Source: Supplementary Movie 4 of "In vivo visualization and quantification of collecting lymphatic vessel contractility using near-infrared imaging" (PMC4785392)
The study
The authors expose the flank collecting lymphatic vessel of anaesthetised mice, fill it with a fluorescent tracer infused into the inguinal lymph node, and develop ways to measure its contractions from stereomicroscope movies.

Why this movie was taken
It is part of developing a way to track vessel diameter. The mouse is a 6-week-old Prox1-GFP animal with no drug stated, but only the near-infrared signal is shown: the tracer P20D680 inside the vessel (white on black), not the vessel wall. The movie appears to be a camera recording of the analysis screen. Right: the vessel at a stated 63x magnification, with a red line and box marking the line drawn across it. Left: the signal along that line at the same moment, with grey counts on the y-axis and distance in µm on the x-axis. The yellow clock runs from 18.481 s to 47.845 s. The screen itself may shift or tilt in view.

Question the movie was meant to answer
How does the signal profile across the vessel behave while the vessel contracts, and what can it tell about vessel diameter?

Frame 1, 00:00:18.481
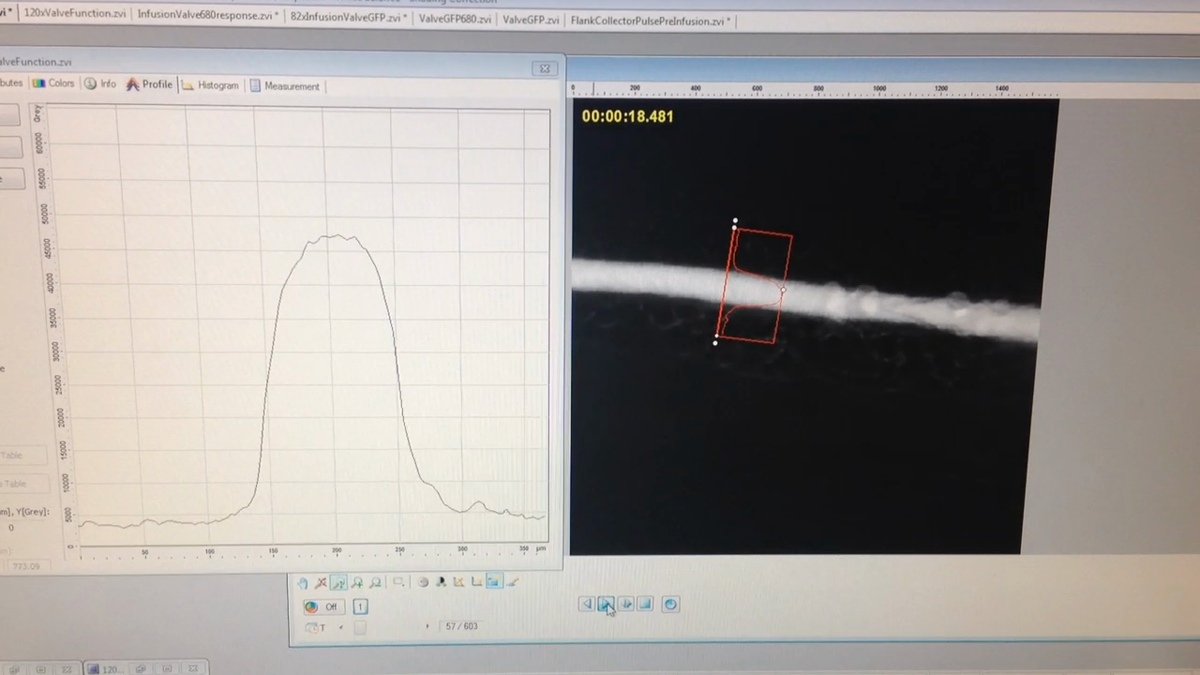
The flank collecting lymphatic is a muscular tube that pumps lymph. In collectors generally, pacemaking in the wall triggers action potentials and calcium entry in lymphatic muscle, which squeezes the lumen; one-way endothelial valves turn each squeeze into forward flow, and the segment then relaxes and refills. Here the wall and its Prox1-GFP endothelium are unseen. P20D680 marks the lymph, so the lumen is read from its contents. Because a stereomicroscope collects light through the vessel's depth, the signal should follow both the thickness of the lymph column and the tracer concentration. The test is whether the profile's width follows the lumen as the muscle contracts, while its height follows depth and filling.

At this moment the segment is open and well filled: tracer forms a continuous column, and the profile is a rounded dome peaking near 47,000 grey counts over a background of about 4,000, roughly 100 µm wide at half height. The dome fits a rounded lumen, thickest at its centre. Farther along, the column turns knobbly, perhaps at a valve region or beneath overlying fat cells. Faint curved outlines beside the vessel are probably adipocytes with a little scattered light or leaked tracer. One frame cannot establish whether this is full diastole.

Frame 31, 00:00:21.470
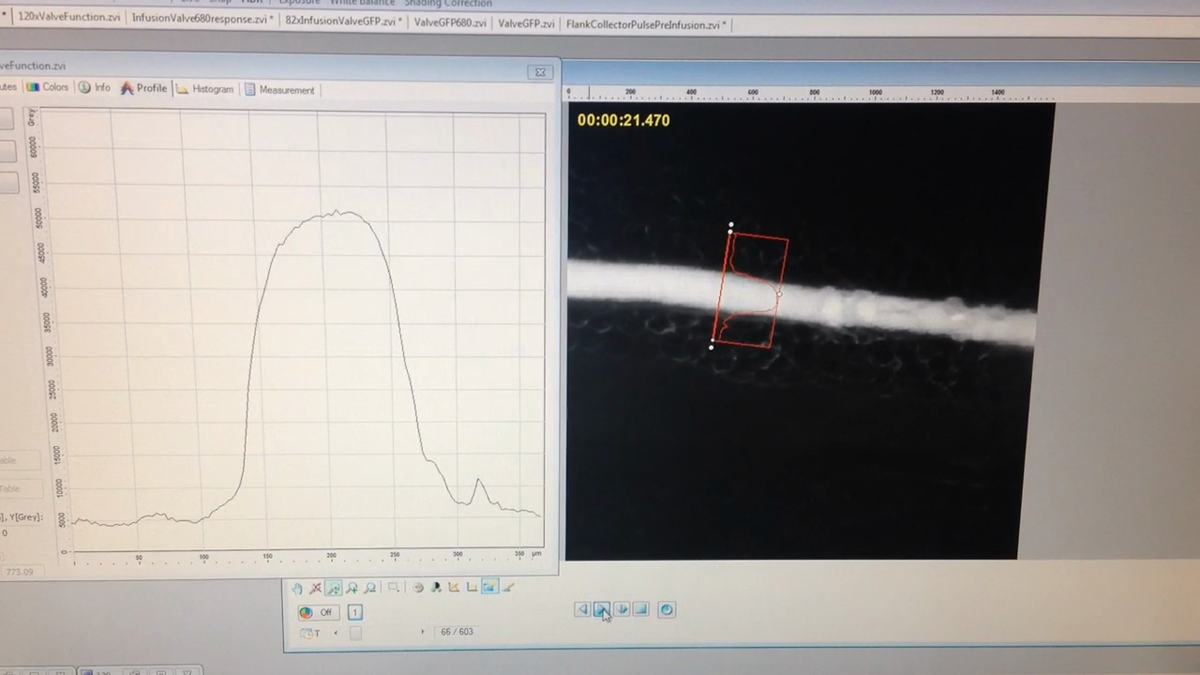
The segment finishes refilling and then starts to contract, so the earlier view was not full diastole. At the measuring line the lymph column widens at half height from about 102 to 134 µm by roughly 20.7 s, while its peak climbs from 47,000 to 52,500 grey counts. It then narrows to about 120 µm and 51,300 counts, with hardly any resting pause between. Lymphatic muscle probably relaxes as lymph enters, then fires near 21 s. Beyond the knobbly stretch the vessel fills and turns slightly earlier, by about 0.3-0.4 s.

In that stretch, 0.5-0.7 mm from the line, a dark midline seam emerges within the lymph just as narrowing begins. It is probably two valve leaflets meeting: the paper's Prox1-GFP movie, apparently of the same stretch, shows a two-leaflet valve there with its tips toward the measured side. Such leaflets overlap when pressure is higher downstream (PMC10915029).

More concentrated tracer would raise the dome without widening its half-height, so a larger lumen explains both changes best. During filling, height gains only 12% against 32% in width. Adipocyte outlines brighten on both sides, adding a peak near 315 µm and a shoulder near 275 µm that may blur the vessel's edge.

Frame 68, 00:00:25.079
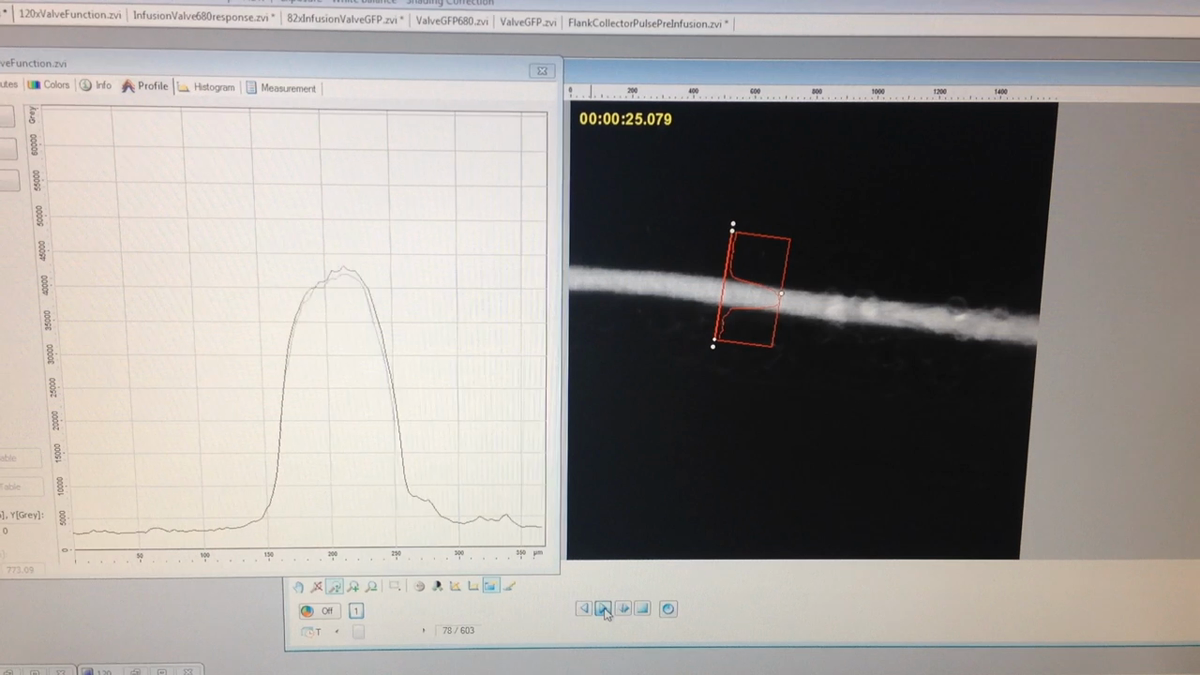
The lymphatic muscle carries the contraction through and just begins to let go: at the measuring line the lymph column narrows from about 120 to 82 µm at half height, then widens slightly to 87 µm. Most of the narrowing is over by 23 s, about 2 s after it began. The vessel stays near 82-84 µm until roughly 24.5 s, which fits sustained shortening, although passive drainage could also narrow it. Counted from the 134 µm filling, the beat removes nearly 40% of the width, or over 60% of the cross-section if round.

The stretch between the line and the valve region narrows as one, but the vessel beyond the valve reaches half-narrowing about half a second earlier. The midline seam disappears by about 22 s as the lumen narrows; the leaflets may have parted, or the lymph around them may be too thin to show them.

The peak falls only from about 51,000 to 41,500 counts, so width remains the stronger gauge. The vessel's midline shifts several µm toward the fat, so one edge alone would misjudge diameter. Adipocyte outlines fade and the background falls, favouring scattered vessel light over stationary leaked tracer.

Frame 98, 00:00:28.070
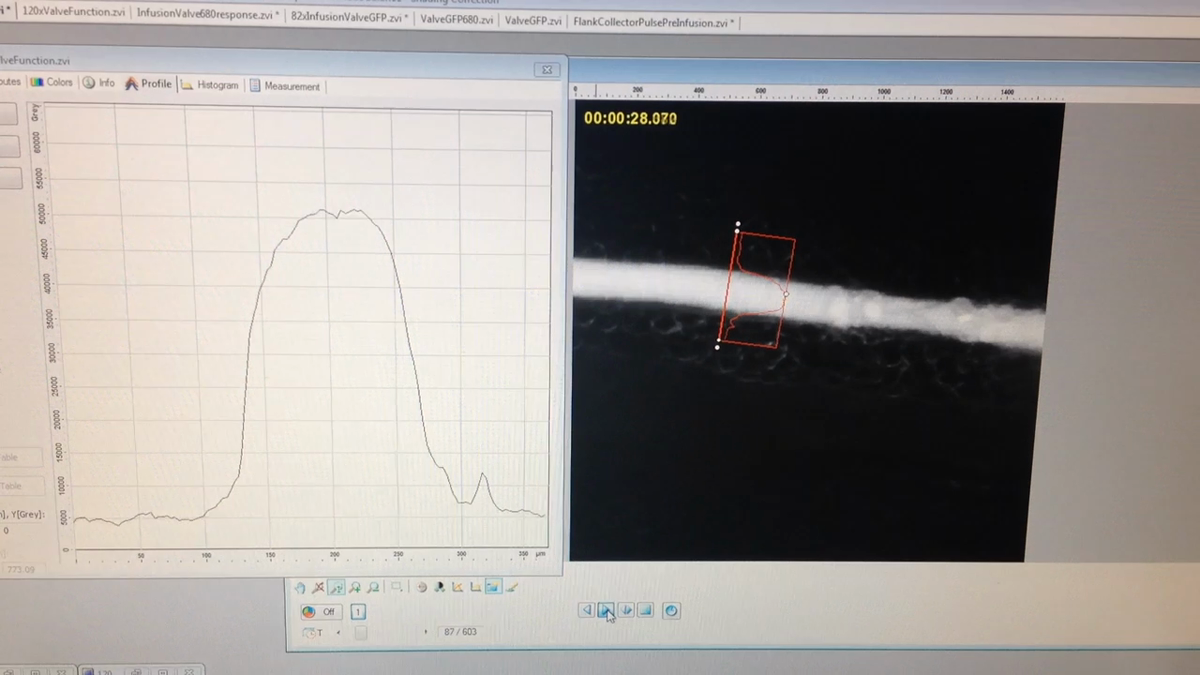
The lymphatic muscle is relaxing and the segment refills. At the measuring line the lymph column widens from about 87 to 127 µm at half height, and its peak climbs from about 43,000 to 51,000 grey counts. Widening is slow until about 26 s, then steady, and it is still under way at the end, short of the 134 µm reached before the first contraction. Narrowing followed by refilling strengthens contraction over simple drainage as the cause. Probably calcium is being cleared from the muscle while lymph pressure distends the wall. Refilling is slower than the squeeze, matching the fast ejection and slower relaxation described in other collectors (PMC12148206).

The vessel beyond the valve region refills first, by about 0.6 s at half-filling, as expected if lymph enters from that side. No midline seam is visible, which fits open leaflets but is not proof of them.

Width gains about 45% but height only about 20%. The edge away from the more visible fat moves out about 27 µm and the other about 12 µm. Adipocyte outlines, the peak near 315 µm and the background all return with filling; the outlines change far more than the vessel's light, so tissue moving into focus probably adds to scatter.

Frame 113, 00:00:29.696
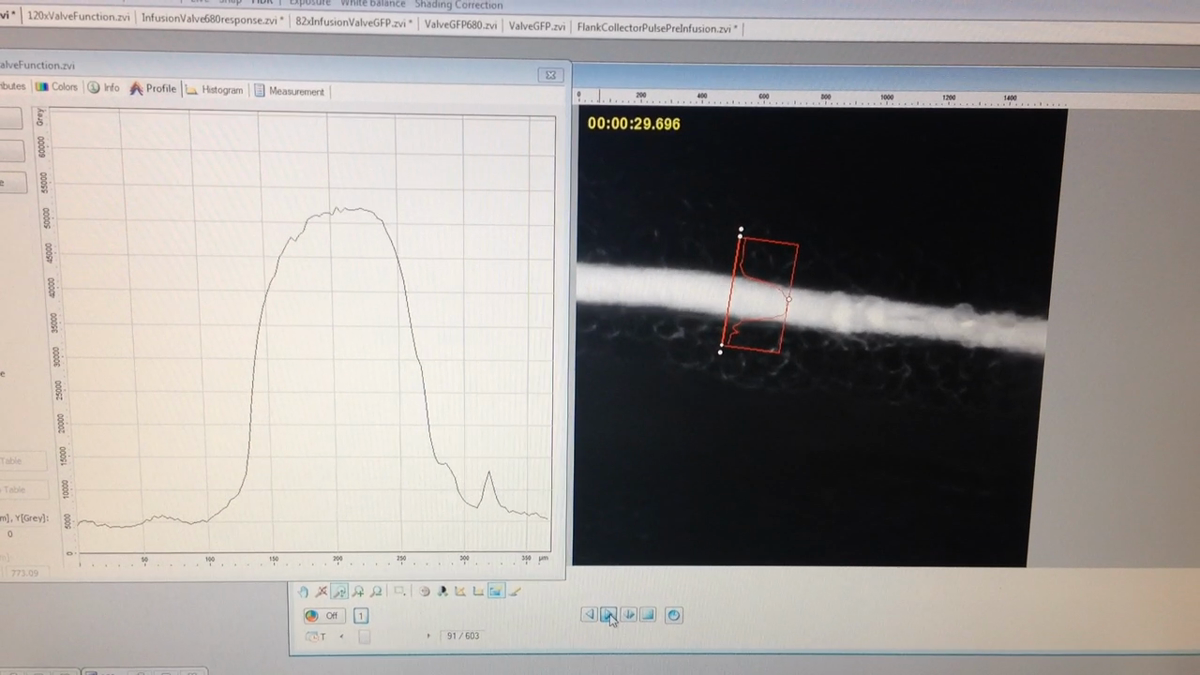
The segment completes its filling and the next contraction starts, without a real resting phase. The lymph column widens at the measuring line from about 127 to 139 µm at half height by 29.1 s, with a peak near 53,400 grey counts, then narrows to about 129 µm and 52,000 counts. The largest size is slightly above the 134 µm of the previous filling, so end-diastolic diameter is similar but not fixed. It probably reflects filling pressure working against muscle tone and the wall's collagen and elastin. Muscle activation presumably begins near 29.2 s, about 8 s after the first beat.

The midline seam returns in the valve region as the segment tops out and sharpens as it narrows, repeating its timing in the first beat. The leaflets probably meet when the measured segment begins to push back against them.

The dome's broad top lies below the top of the grey scale, so obvious clipping is unlikely. A round column would also give a gently curved crown, and its half-height width would be only about 87% of its true diameter, so this measure tracks change better than absolute size. The adipocyte peak near 315 µm briefly weakens and returns, probably through tissue motion.

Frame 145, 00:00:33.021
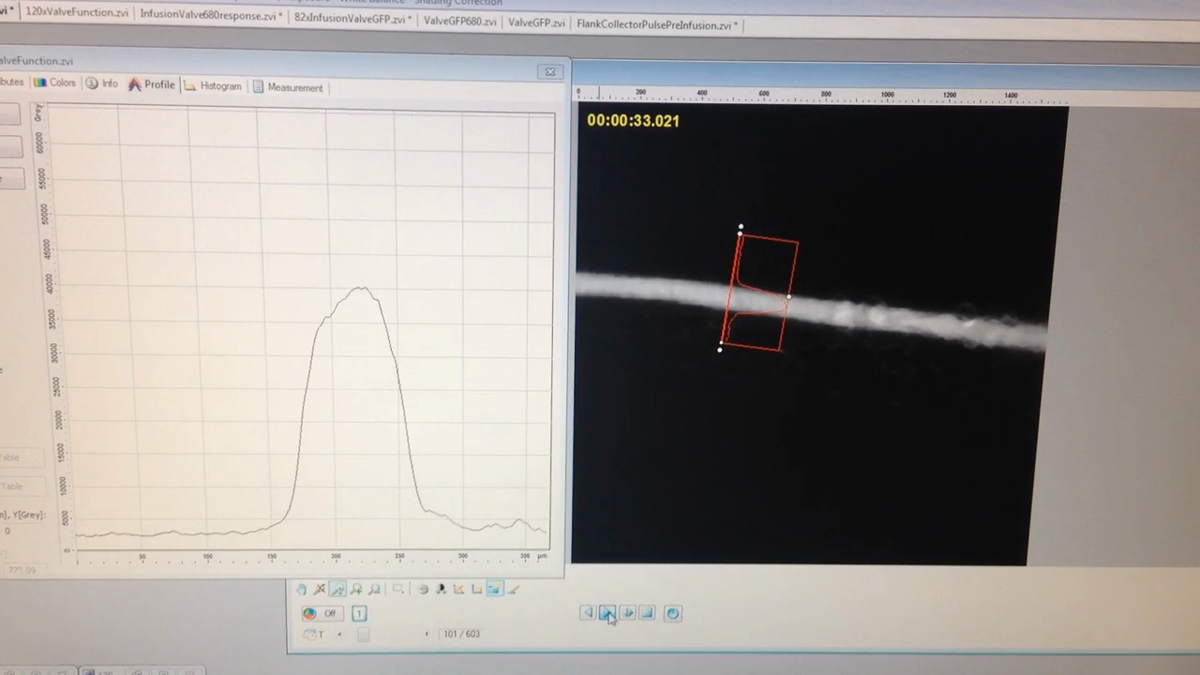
The lymphatic muscle carries through its second contraction: the lymph column narrows at the measuring line from about 129 to 77 µm at half height, slightly smaller than the 82 µm of the first beat. Narrowing is mostly complete by about 31.3 s, then creeps a little further and holds until the end, which fits a fast calcium-driven shortening followed by sustained force. The beat began roughly 8 s after the first, suggesting rhythmic pacemaking near seven beats per minute, though two beats are few. From its 139 µm filling the segment loses about 45% of its width, or nearly 70% of its cross-section if round, yet the lumen stays open and tracer-filled.

The part beyond the valve region again leads at half-narrowing, by about 0.3 s, and the midline seam again vanishes early in the squeeze, by about 30 s.

Peak signal falls only about 23%, from 52,000 to 40,000 counts, against 40% in width over the same time. Near 33 s the whole field, fat included, jumps sideways by about 8 µm and settles, probably a breath, so edge positions from one frame can mislead. Adipocyte outlines fade and background nearly halves, as scattered vessel light should.

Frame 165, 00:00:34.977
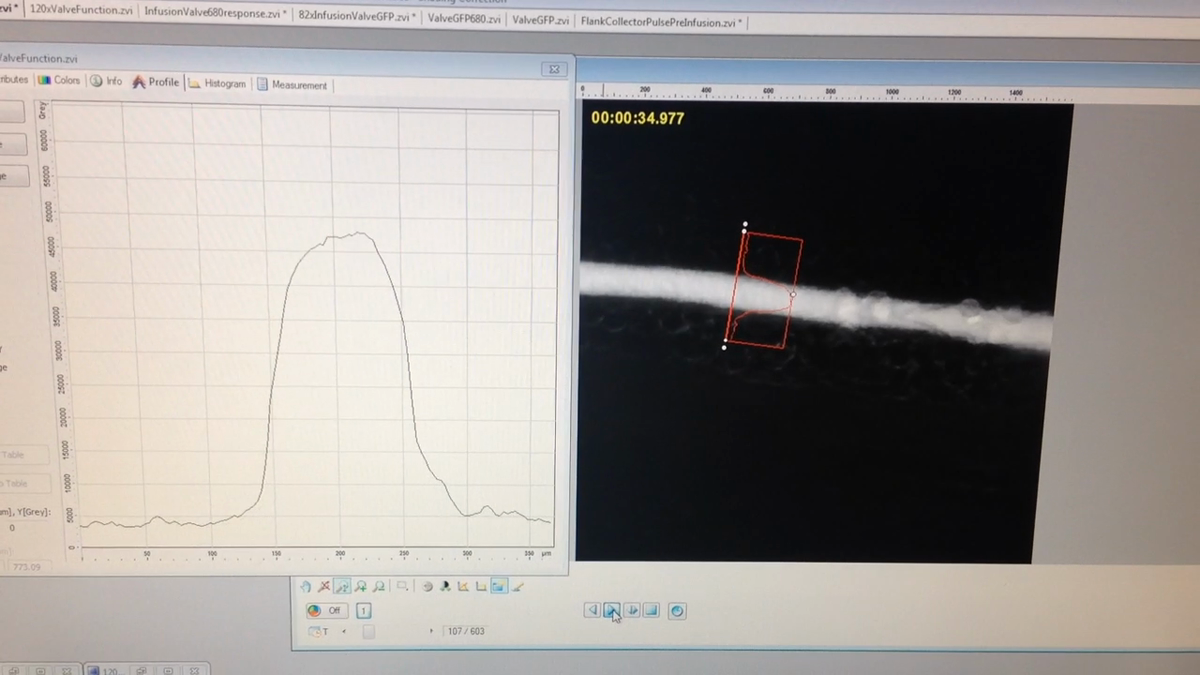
The lymphatic muscle is relaxing for the second time, and lymph is refilling the segment: the column widens at the measuring line from about 78 to 105 µm at half height, about 80% more cross-section if round. Widening starts within about half a second and proceeds steadily, more slowly than the preceding squeeze. It remains well short of the earlier 139 µm, so filling is unfinished. Relaxation begins about 8 s after the last one did, which supports the regular rhythm. Calcium is probably leaving the muscle cytoplasm while inflow pressure distends the wall. The vessel beyond the valve region is again ahead, already about half refilled while the measured segment is not, and no midline seam blocks the lumen between them.

The peak rises only from about 40,000 to 48,000 counts. That pairing of width and height nearly repeats the partly filled vessel at the start, suggesting little net change in tracer concentration. Allowing for the brief sideways jump at 33 s, both edges move out, the one away from the fat somewhat more (about 17 against 11 µm). Adipocyte outlines and a shoulder beside the fat-side edge return with filling, so a low threshold there could overestimate diameter.

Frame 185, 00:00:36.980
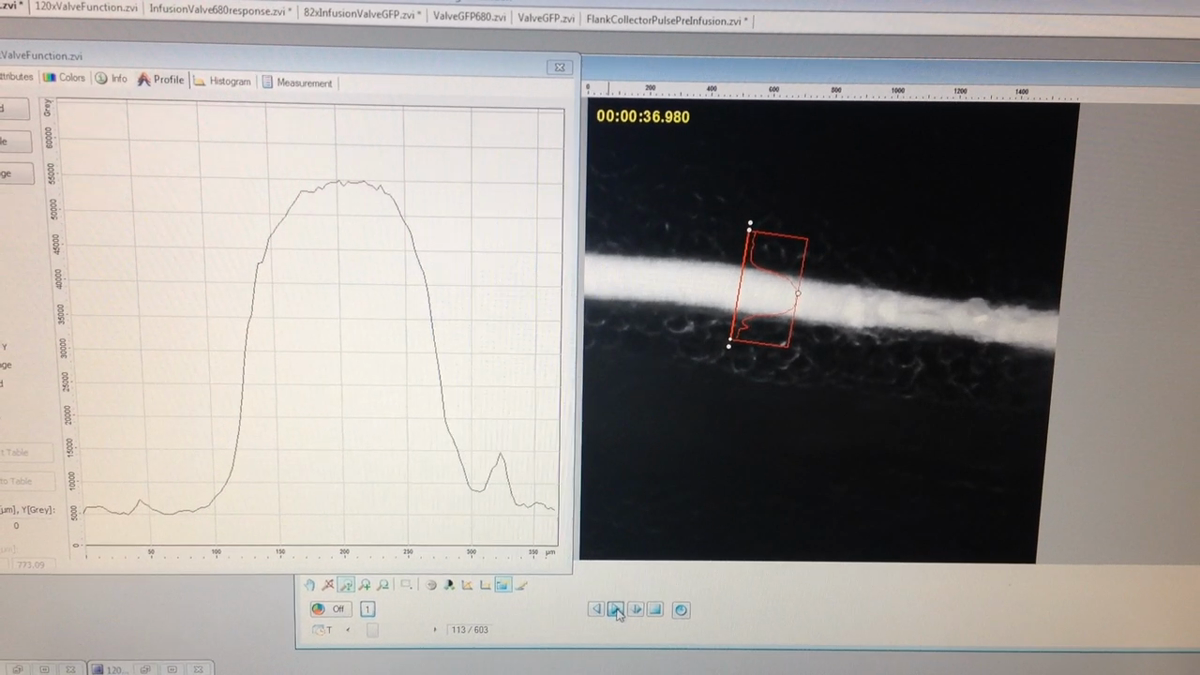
The lymphatic muscle keeps relaxing and the segment fills slightly beyond its earlier levels: at the measuring line the lymph column widens from about 105 to 144 µm at half height, compared with 134 and 139 µm in the two previous fillings. If round, its cross-section nearly doubles. Widening levels off from about 36.4 s, and the measured segment has not clearly begun to contract. The gradual rise means end-diastolic size is not fixed. The vessel beyond the valve does not share it, reaching about 132 µm against 138 µm two beats before, so more inflow along the whole vessel is not the simplest cause; more lymph passed on across the valve, or lower muscle tone in the measured segment, could be.

The midline seam reappears in the valve region during this late filling, so the leaflets probably approach each other as pressures even out.

The peak rises from about 48,000 to 54,800 counts, only 15% against nearly 40% in width. Defocus alone would not raise both, and more concentrated tracer would not explain the widening. The edge away from the fat moves out about 23 µm and the other about 16. The adipocyte peak near 320 µm strengthens but stays separate from the dome, so a half-height threshold excludes it.

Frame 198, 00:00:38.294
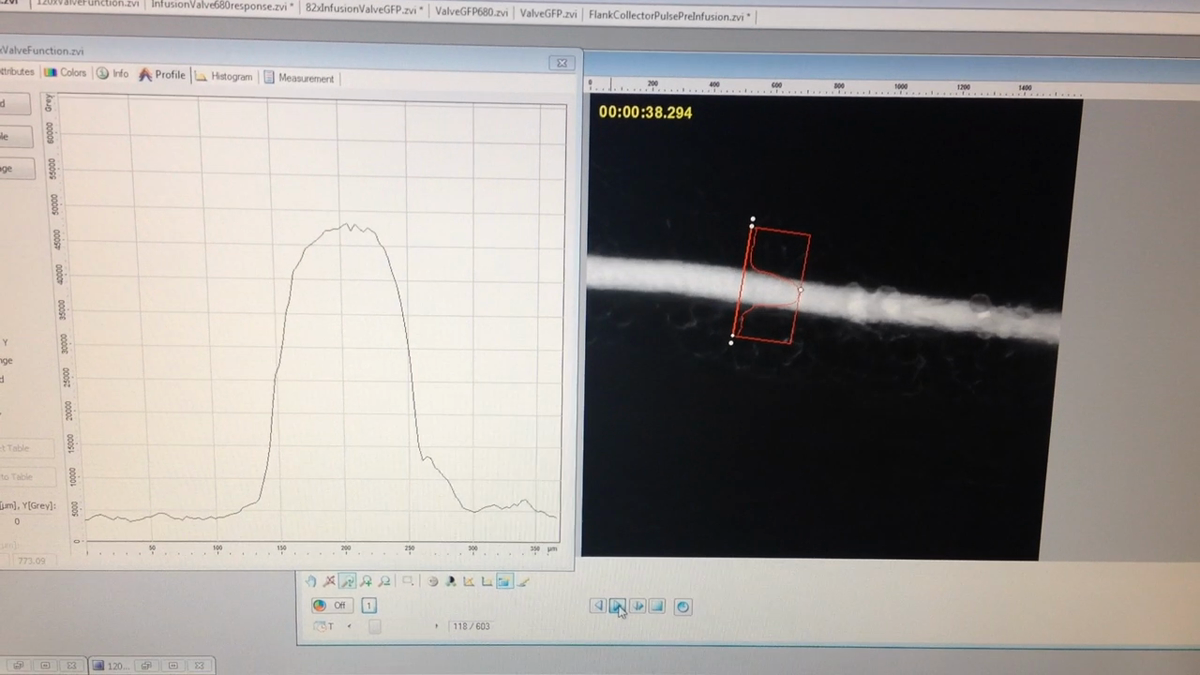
The lymphatic muscle begins a third contraction almost as soon as filling levels off: the lymph column narrows at the measuring line from about 144 to 104 µm at half height, removing nearly half its cross-section if round. Narrowing is clear by about 37.2 s, then steepens, and it is still under way. This onset comes roughly 7.8 s after the last, so three beats now support a regular pacemaker. The slightly larger filling has not obviously hastened it, although pressure raises contraction rate strongly in other mouse collectors (PMC12148206).

The vessel beyond the valve region again leads, by about 0.4 s at half-narrowing. The midline seam is most distinct near 37.6 s and faint by the end, so the leaflets probably close as the measured segment starts to squeeze, which would oppose backflow.

The peak falls from about 54,800 to 48,000 counts. This width and height nearly match the partly refilled vessel at 35 s, so the profile follows lumen size similarly in either direction, arguing against a large tracer-concentration change. Both edges move in by about 20 µm this time. The adipocyte peak fades almost to background, leaving a shoulder near 260-290 µm that would mislead a low threshold.

